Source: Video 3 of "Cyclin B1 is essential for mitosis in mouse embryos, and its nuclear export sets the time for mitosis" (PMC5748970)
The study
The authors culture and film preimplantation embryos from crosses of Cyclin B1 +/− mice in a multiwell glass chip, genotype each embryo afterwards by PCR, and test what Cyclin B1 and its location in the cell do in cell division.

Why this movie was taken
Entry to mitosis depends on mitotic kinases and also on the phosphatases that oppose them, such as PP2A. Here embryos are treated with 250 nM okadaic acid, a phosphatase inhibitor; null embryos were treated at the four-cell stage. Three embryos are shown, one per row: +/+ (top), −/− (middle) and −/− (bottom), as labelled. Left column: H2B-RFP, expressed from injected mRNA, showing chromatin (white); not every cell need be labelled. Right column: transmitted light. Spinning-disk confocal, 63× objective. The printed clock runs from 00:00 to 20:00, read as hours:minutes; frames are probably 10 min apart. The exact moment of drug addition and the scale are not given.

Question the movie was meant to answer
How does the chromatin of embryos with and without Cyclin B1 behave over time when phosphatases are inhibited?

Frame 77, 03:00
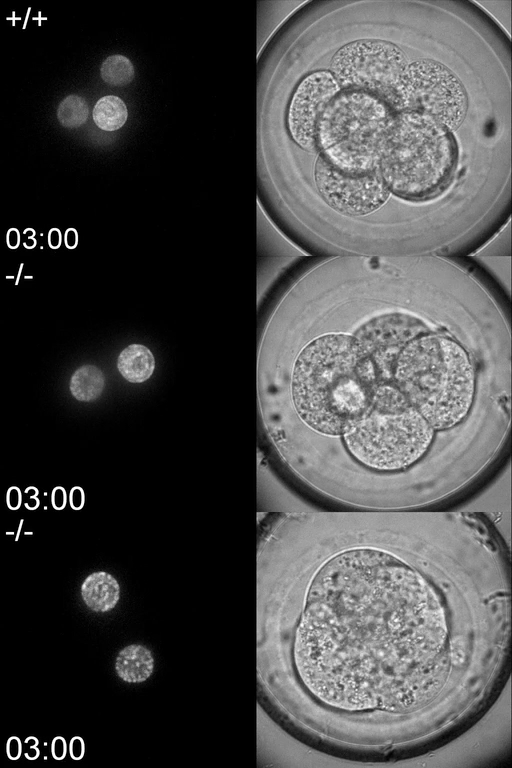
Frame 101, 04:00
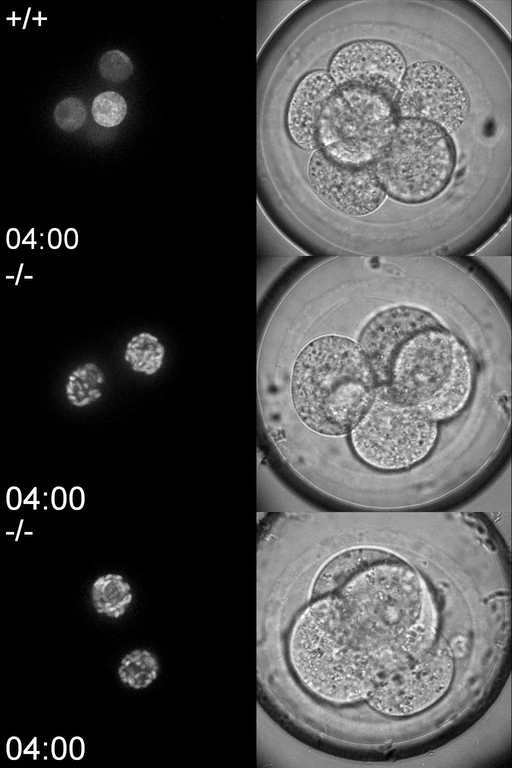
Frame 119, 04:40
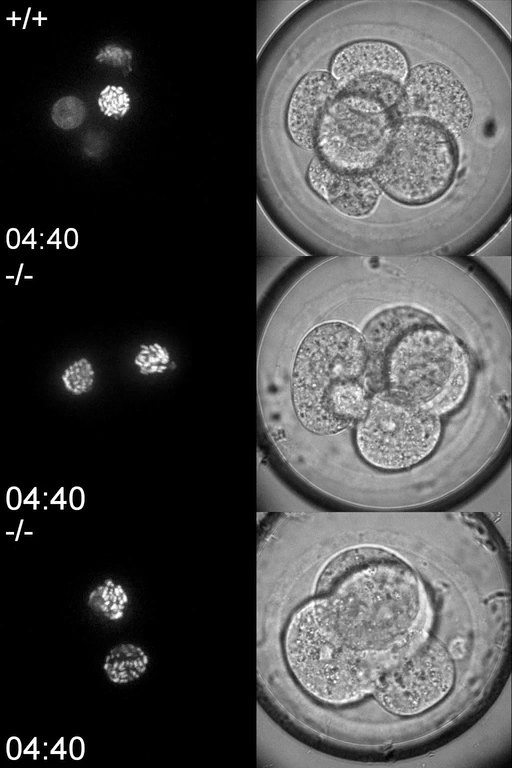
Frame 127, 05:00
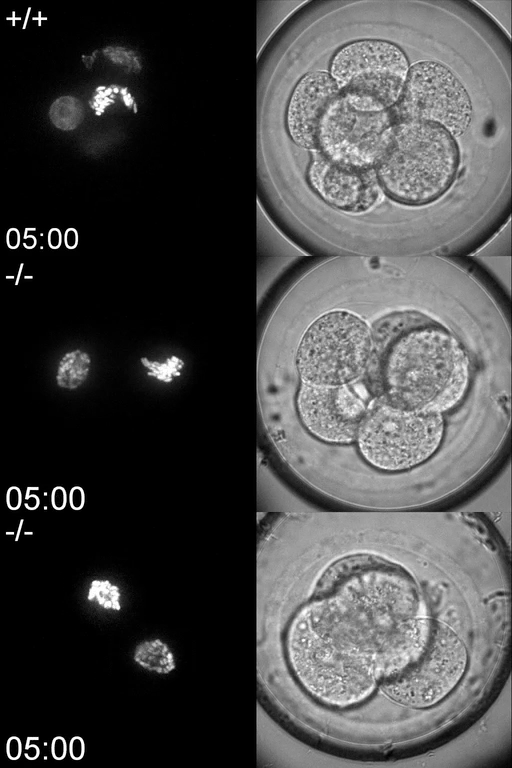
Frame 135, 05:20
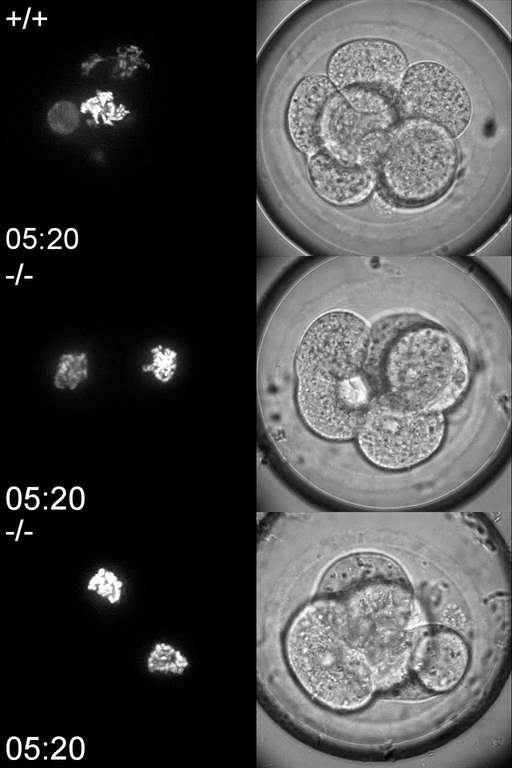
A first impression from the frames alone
A null nucleus swells late in its long prophase-like state, just before it collapses. Frames show: this nucleus keeps nearly the same diameter from 00:00 to about 04:00. At 04:30 it looks roughly a fifth to a third wider by eye, with rods spread apart and dark gaps between them, and by 04:40 its chromosomes have collapsed. The notes do not mention the enlargement. Inference: nuclear import or osmotic swelling may continue while the envelope stays closed, so that a Cyclin B1-null nucleus lingers with condensed chromosomes in an intact, expanding envelope. The envelope may then give way partly by tension. The middle null, whose prophase is shorter, shows no obvious enlargement at 04:00. A change in optical section or embryo rotation could mimic this in one nucleus.

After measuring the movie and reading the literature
Null nuclei widen slightly before their chromosomes collapse
In 8 of 9 measured nuclei from mouse embryos lacking Cyclin B1, the outline of the condensing chromosomes widened by about 4-16% before it collapsed, but the two nuclei whose boundary could be seen directly did not swell.

First, what speaks against swelling. The movie has no envelope marker and no z-stack, so the decisive tests cannot be run. The nearest substitute, the area that excludes EB3-GFP, swells in 0 of 2 null nuclei: it shrinks from 36.8 to 32.4 px before tubulin enters in Video 5 and falls from about 32 to 29 px in Video 4. The H2B outline in Video 5 does not widen either.

What is seen is narrower. The outline of the chromatin widens before collapse in 8 of 9 null nuclei: 4 of 4 here, 4 of 4 under the Wee1 inhibitor in Video 7, 0 of 1 in Video 5. The nucleus the first reader picked is the strongest: 39.9 px at 2:00-3:10, 42.1 at 4:00, 46.4 at 4:30, 36.7 at 4:40. A stricter edge measure gives 10% in all and 5% after 4:00. Only the long axis grows by a fifth. Scatter is near 0.1 px for this nucleus, and simulated rods do not widen the mean outline. The other three gain 4-10%, nearer to the simulated scatter.

The middle null widens 8-10%, although the first reader saw none there and used that to tie swelling to a long prophase. That link is weakened.

Wild type is a weak control. Here one nucleus of three is clean through condensation (0-3%), and another creeps up 3% by edge before it scatters. In Video 7, of four wild-type nuclei, three are flat or fall and one rises 3%. Wild-type condensation passes in one or two frames, and the wild-type cells are at a later cell stage, so genotype is not isolated.

Swelling, flattening of the nucleus as cells reshape, and rods splaying through a failing envelope all remain possible. Signal changes in some nuclei leave focus open there. Import, osmotic pressure and tension are untested.

The source paper prints these frames in Fig. S2B without mention of size. The nearest paper I opened reports larger nuclei and an unfolded, tense envelope in human prophase as chromosomes condense (PMC13434721). What is left is a possible new case of that known event, in null mouse blastomeres. Lamin and an import reporter in z-stacks every minute, in null and wild-type cells of one stage, would decide it.

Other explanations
1) Flattening or reshaping as blastomeres round up, without volume gain: about 30%. For: anisotropic growth (50x43 px; second nucleus 46x38 at 4:40); nuclei move and cells reshape at the same time. Against: both axes of the upper nucleus grow; four nuclei in two embryos widen at the same stage.
2) Weakening or open envelope letting rods splay out before clumping: about 20%. For: ragged outline, protruding rods, EB3 areas that do not grow. Against: gradual rise over 4:00-4:30 in the upper nucleus.
3) Focus or section change: about 7%. For: signal changes in some nuclei; Methods do not say whether Video 3 is a projection. Against: upper nucleus keeps its total signal to roughly 6% up to 4:30, and widening is in one direction in 4 of 4.
4) Threshold or brightness artefact: about 3%. Against: three measures agree in direction and the simulation shows little bias.

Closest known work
PMC13434721 (opened in passages) is nearest: in human cells nuclear volume rises and the envelope unfolds in prophase, with tension depending on chromosome condensation. Same: swelling with condensing chromosomes before breakdown. Left as new: only the setting, Cyclin B1-null mouse blastomeres under okadaic acid or a Wee1 inhibitor, and only as a chromatin outline.
Abstract only, not opened: PMC7265243 (cells lacking cyclin B can enter mitosis, envelope breakdown the final barrier); PMC11962124 (long prophase-like state after PLK1 inhibition); PMC10338514 (inward nuclear shape fluctuations before breakdown, nearer to the shrinking EB3 areas); PMC4913252 (nuclear size in mouse embryos).

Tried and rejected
Fixed threshold per row merged touching nuclei. Brightness artefact of rods: not supported by simulation. Edge tracking of the EB3 area in Video 5 lost the nucleus in several frames and was replaced by a half-level contour with overlays. In a check Video 7 WT2 is contaminated by a neighbour (values near 40), so a check was used. Video 2 nuclei grow during arrest by eye only. Searches on okadaic acid in embryos and on osmotic swelling found no closer match.

